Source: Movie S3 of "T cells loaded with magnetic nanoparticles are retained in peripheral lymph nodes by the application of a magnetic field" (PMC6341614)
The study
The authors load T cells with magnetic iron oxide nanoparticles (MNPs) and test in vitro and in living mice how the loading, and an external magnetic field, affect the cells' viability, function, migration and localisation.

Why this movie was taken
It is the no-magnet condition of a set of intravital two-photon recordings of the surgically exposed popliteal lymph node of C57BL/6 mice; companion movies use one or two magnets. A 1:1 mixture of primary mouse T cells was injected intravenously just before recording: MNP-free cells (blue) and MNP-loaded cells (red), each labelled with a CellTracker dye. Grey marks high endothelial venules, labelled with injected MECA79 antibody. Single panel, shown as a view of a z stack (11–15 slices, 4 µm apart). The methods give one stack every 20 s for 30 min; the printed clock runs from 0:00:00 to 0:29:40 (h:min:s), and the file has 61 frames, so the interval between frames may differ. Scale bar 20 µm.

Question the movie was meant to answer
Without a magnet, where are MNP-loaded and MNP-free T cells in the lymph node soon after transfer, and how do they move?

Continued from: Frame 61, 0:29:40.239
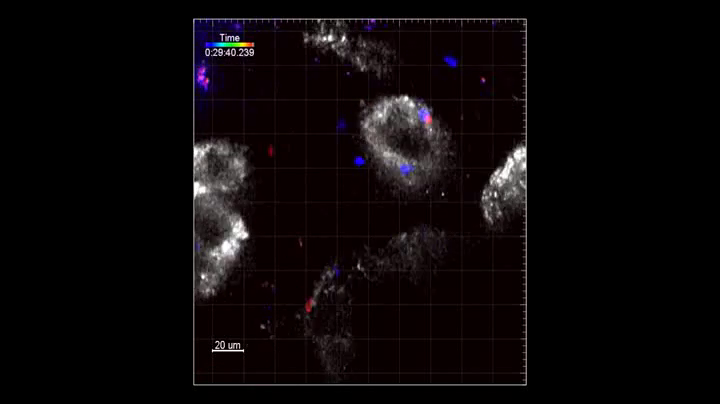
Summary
The lymph node recruits T cells from blood across HEVs, whose peripheral node addressin is labelled by MECA79. In other work, T cells roll, arrest, cross the endothelium, crawl in a narrow channel under the vessel's reticular-cell sheath, then enter the parenchyma (PMC9715433). At 0:00, cells of both kinds already lie at HEVs and between them. MNP-free and loaded cells then crawl in bursts and pauses, with bursts of about 10–20 µm/min. Two loaded cells touch from about 2:00 to 2:40, then part. A rounded loaded cell re-elongates and travels about 24 µm between 6:00 and 7:40. From 12:00 to 13:00, an MNP-free cell and a loaded cell leave the upper HEV's edge in tandem, the best exit candidates. Meanwhile a loaded cell stays in the cross-cut HEV wall from 0:00 to 17:20, and probably the same cell is there from 27:40 to 29:40, when an MNP-free cell joins it. The movie holds no new images between 17:20 and 27:40. Depth shifts explain many appearances and disappearances; several cells dim and brighten again along one path.

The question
Partly answered. Without a magnet, both populations occupy the same places: HEV walls, their outer edges and the nearby parenchyma (0:00, 12:40, 29:40). Both crawl with stop-and-go motility and no consistent shared direction. Pooled, drift-corrected steps overlap broadly, the middle half being about 4–11 µm/min for loaded and 3–10 µm/min for MNP-free cells, though a few cells supply most steps. Loaded cells show this crawling at 6:00–12:00 and MNP-free cells at 1:40, 7:40 and 14:40–16:00; at 12:40 a loaded cell passes the tandem pair in the opposite direction. MNP loading therefore does not abolish motility, and entry into the node is strongly implied. Too few cells were tracked to exclude a modest effect on speed, entry or dwell time. No complete crossing was resolved, and this movie alone cannot show a magnet's effect.

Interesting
1. A loaded cell stays in one HEV wall for over 17 minutes, and an MNP-free cell lies beside it at 29:40. They may share a waiting site in or under the endothelium; in other work T cells stay about 20 minutes in the channel beneath it but keep crawling there, and a blocking dose of MECA79 lengthens that stay (PMC9715433). The MECA79 label could therefore contribute. Residence is fairly certain until the gap; the site and cause are guesses. A blood-lumen dye, a non-blocking vessel label, finer z-steps and dwell times from many cells of each kind would test it.

2. Two cells leave one HEV edge in sequence (12:00–13:00). They may use a shared exit site, as known from other work (PMC9715433), and a shared stromal path. Confidence is moderate for the sequence, low for the mechanism. Labelling basement membrane and stromal fibres, and testing whether exits cluster more than chance predicts, would help.

3. A loaded cell crawls to an HEV's outer wall, stretches against it and backs off (13:00–16:00). It may be sampling perivascular stromal or dendritic cells, or contact may be random. The approach is clear; its purpose is unknown. Imaging reporter mice for those cells and measuring contact times would test this.

